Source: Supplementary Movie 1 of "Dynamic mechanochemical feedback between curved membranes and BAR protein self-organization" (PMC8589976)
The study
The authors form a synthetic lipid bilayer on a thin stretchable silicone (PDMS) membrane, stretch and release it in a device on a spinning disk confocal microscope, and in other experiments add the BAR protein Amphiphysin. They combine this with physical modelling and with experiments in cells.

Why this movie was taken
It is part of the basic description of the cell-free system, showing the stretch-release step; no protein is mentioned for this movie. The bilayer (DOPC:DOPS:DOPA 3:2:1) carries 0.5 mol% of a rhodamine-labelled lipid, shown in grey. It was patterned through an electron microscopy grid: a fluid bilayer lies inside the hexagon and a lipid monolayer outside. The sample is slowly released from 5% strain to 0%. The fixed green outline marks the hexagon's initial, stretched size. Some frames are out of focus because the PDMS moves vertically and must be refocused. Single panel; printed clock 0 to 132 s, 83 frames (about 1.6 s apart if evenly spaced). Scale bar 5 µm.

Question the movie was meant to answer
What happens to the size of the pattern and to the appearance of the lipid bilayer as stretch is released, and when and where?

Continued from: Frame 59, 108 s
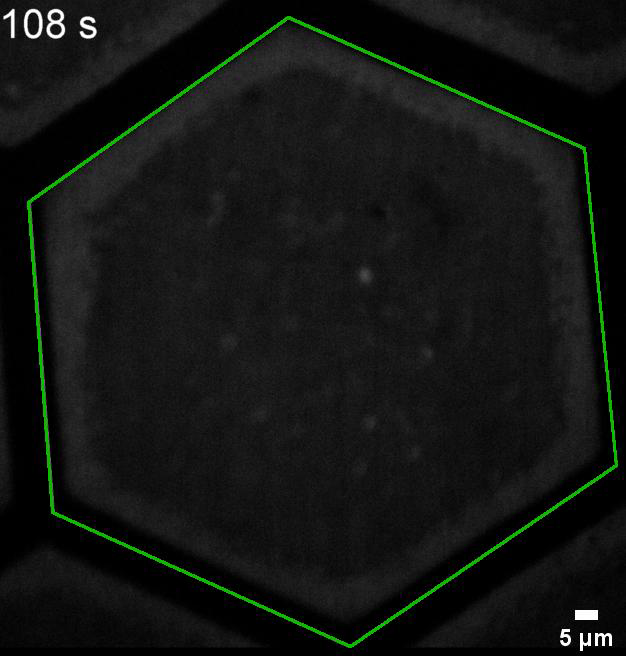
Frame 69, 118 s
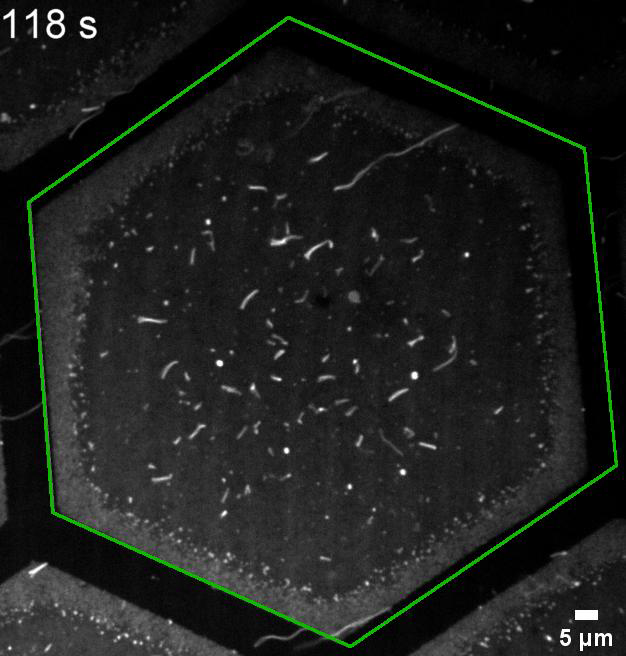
The bilayer now stores excess area mainly in tubes. About fifty curved rods, mostly 2–6 µm long, stand among compact bright buds, where the sharpest views up to 103 s showed about ten. Blurred spots at 108 s map onto some buds and tubes here, so part of the population already existed. The rest probably elongated as tension fell, but lost focus hides when. As the plane returns at 116 s, tubes shine while bilayer and border are still dim, so many probably rise above the surface; bending between 116 and 118 s shows they are flexible.

One filament about 30 µm long runs from the bilayer across the border, and others cross the monolayer; whether they grew now or lay out of focus is unknown.

Besides drifting by about 5 µm, the patch has shrunk by roughly another 1.4% while out of view, a large part of the whole release, so the main growth of tubes coincides with rapid recoil. The border resolves into discrete beads along its inner fringe.

The bud right of centre is now a dim, soft disc beside sharp tubes. It dims together with the bilayer and border, so it probably lies close to the surface, below the plane in focus; its shape is still compact.

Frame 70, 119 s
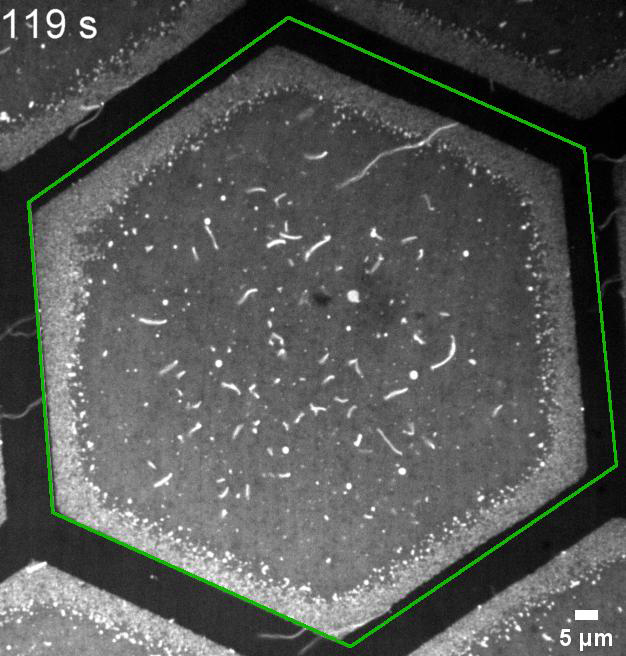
The bilayer is holding its excess membrane as mobile tubes beside compact bodies, with almost no further recoil in this step, since spots and borders shift by only about 0.2 µm. Measured corner to corner, the patch is now about 5% smaller than its outline, so release is probably near completion.

Rhodamine rises in bilayer, border and neighbouring patches together as focus returns, so the extra faint spots need not be new. The tubes keep their sites while flexing: the long one toward the right settles into a smooth arc about 8 µm long, and a kinked one at upper left straightens. The 30 µm filament changes its bends but still ends at the bilayer's outer edge, where others also seem to meet, so they are probably anchored there.

The body right of centre now sharpens with the bilayer, about 2.5 µm wide with a side lobe. It therefore lies near the surface, as a membrane bud would, though an adherent vesicle remains possible.

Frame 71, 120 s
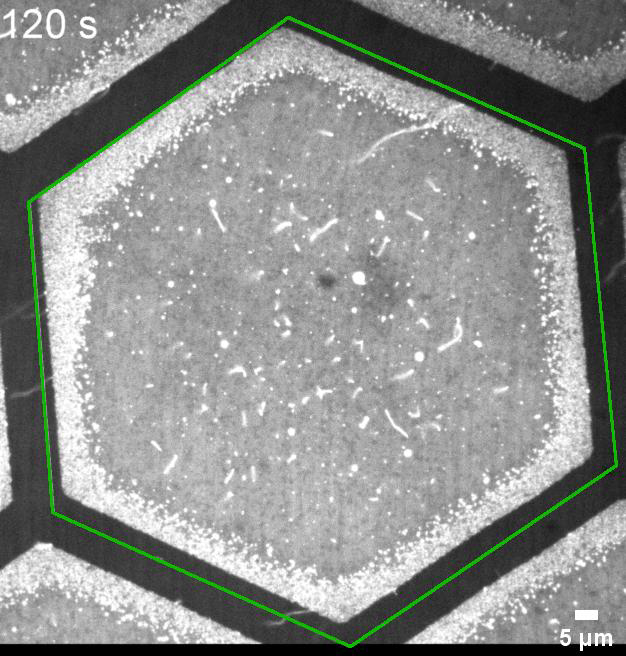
The bilayer has stopped shrinking, at least over this step. Spots across the patch all shift by the same 4 µm or so, and its corner-to-corner size stays 5–6% below the stretched outline. A uniform shift means drift or realignment of the image, whereas recoil would bring the edges together. The border band keeps its width, so the membrane still shows no slip.

The rhodamine signal rises in bilayer, border and neighbouring patches together, while several tubes fade. A rod about 6 µm long at the left disappears, others blur, and filaments crossing the monolayer weaken. Losing this many tubes within about a second is unlikely to be reabsorption, since the bilayer sharpens at the same moment. The focal plane has more likely settled onto the bilayer, leaving membrane above it out of focus, the converse of 116 s. This strengthens the idea that many tubes rise into the fluid.

Most larger round bodies stay sharp, so they probably sit near the surface. Tubes still in view keep flexing: the long arc at the right kinks, and the lower-left rod tilts more steeply.

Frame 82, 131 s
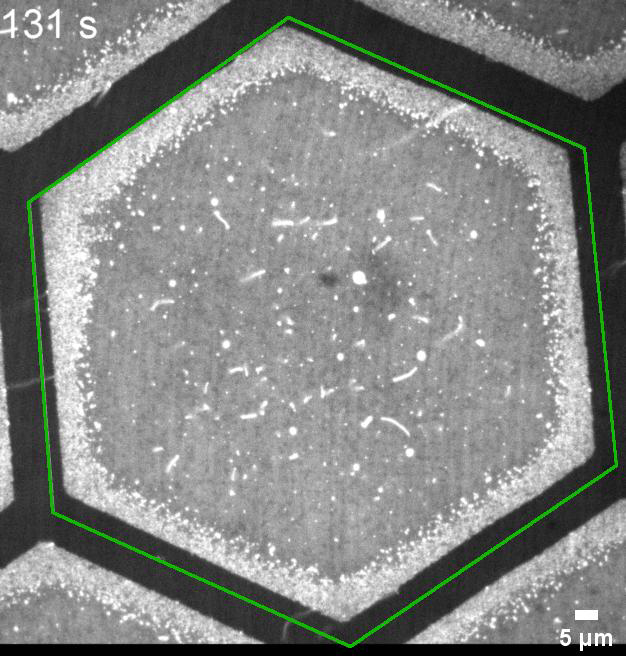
The bilayer has reached a nearly steady state: the support has stopped recoiling, but the stored membrane remains. Corner to corner, the patch is still 5–6% smaller than its outline in different directions, and most spots shift together by only about 0.4 µm, which is drift.

The tubes keep bending and pivoting rather than shortening consistently or growing. Rods above the centre swing into an almost horizontal row, the lower-right tube bends from straight to arc, and the long arc at the right dims and reappears. Some filaments on the monolayer also swing while still meeting the bilayer's edge, as expected of anchored tubes. A curved rod clear at the left by 131 s could be newly in focus. Round bodies hold their places, so no tube-to-bud conversion is evident.

Shortening in both directions removes about 10% of the flat area, over 1000 µm². If the tubes are about 100 nm wide, those visible hold only a small part; the rest is probably in buds, the beaded border or unresolved folds, or was lost.

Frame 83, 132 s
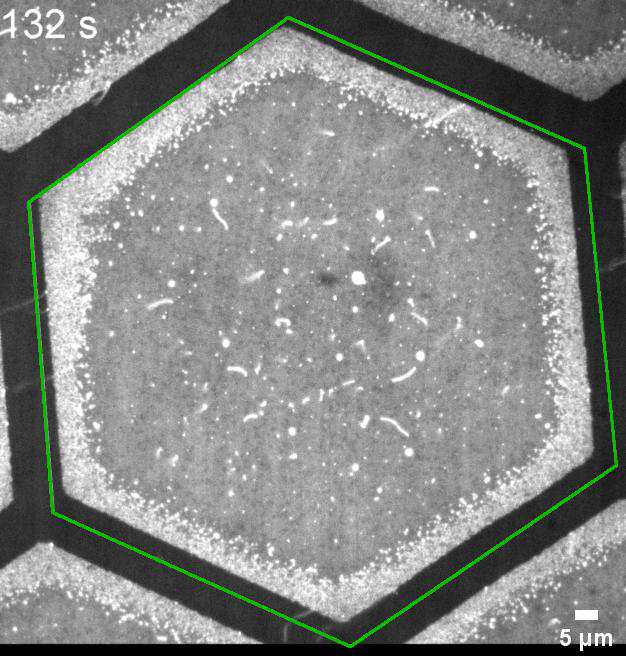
The bilayer stays in its steady state at full release, with its tubes fluctuating but not being reabsorbed overall. Its edges hold position, and round bodies across the patch shift together by only about 0.2 µm, so the PDMS shows no further recoil. The border band keeps its width and beaded fringe.

The tubes change apparent length in opposite directions within about a second. The hooked one at the left straightens to about 5.5 µm, while a rod toward the lower left drops from about 4 to 2 µm and the row above the centre weakens. Nearby round bodies stay sharp, so tubes tilting in and out of focus explain this better than lipid moving in and out of them. Filaments on the monolayer also fade or appear faintly near the border, consistent with swinging.

Lost tension has therefore not drawn the visible tubes back in over the roughly 14 s since 118 s. Their longer-term fate remains open.

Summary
The fluid bilayer resists changes in lipid area but bends easily, so when its elastic support shrinks it has more area than the flat surface can hold. At 0 s it was nearly uniform and filled the stretched outline. Linear recoil was about 0.5% by 21 s, 1% by 34 s, 2% by 59 s, 2.5% by 79 s, nearly 4% by 106 s and 5–5.5% by 118 s, with no further shortening to 132 s. Where focus allowed the comparison, bilayer interior, border band and neighbouring patches contracted by the same fraction, so the membrane followed its support without visible slip.

The bilayer probably first lost tension or formed undulations too fine to see, then stored area out of plane. Small bodies multiplied from about ten at 12 s to 40 at 34 s and 75 at 55 s, and some lengthened into rods by 52–59 s. By 118 s about fifty flexible tubes stood among round bodies and a beaded border. They bent and pivoted until 132 s without overall reabsorption. With no protein mentioned, excess area and membrane elasticity probably suffice, and in a companion movie an unstretched bilayer forms no tubes during 3 min before protein appears. The tubes' lipid source was not measured.

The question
The pattern shrinks with its support by 5–5.5%, and the originally smooth bilayer acquires tubes and round, bud-like bodies across its interior and beads along its border. The movie answers this clearly for the size and the end state: compare 0 and 132 s, with 79 s in between.

It answers partly for timing. Buds appear or brighten between 12 and 34 s, and the first rods by 52–59 s. About ten rods are visible in sharp views up to 103 s and 25–32 in equally bilayer-focused views from 120 s, so most tubes really formed in between, as recoil added about 2%; defocus from 105 to 116 s hides exactly when. The movie does not resolve tube width, show whether every round body connects to the bilayer, or account for all the lost flat area.

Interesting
Beads crowd the inner fringe of the border band, beginning by 49–65 s and strongly by 132 s. The edge may favour budding through weaker adhesion or extra lipid. The enrichment is clear, the cause uncertain. Mapping fluidity by photobleaching, and repeating without stretch or with other pattern shapes, would test this.

Filaments cross the monolayer by 118 s and seem to meet the bilayer's edge, one of them about 30 µm long. They could be tubes drawn from the border, or older strands brought into focus. Anchoring is likely, origin unknown. Z-stacks throughout release, and photobleaching a filament to watch lipid refill it from the bilayer, would distinguish these.

One site right of centre goes from a spot at 37 s to a rod almost 4 µm long at 70–74 s, then to a compact body by 75 s that remains to the end. Its signal grows as it lengthens and changes little as it rounds, which favours a bud that became a tube and rounded again over an arriving vesicle. In the authors' longer companion movie, tubes are likewise described as relaxing to buds, over minutes. My confidence is moderate, since bright points are clipped. Fast volumetric imaging, photobleaching recovery and gentle re-stretching could show whether it is connected and reversible.

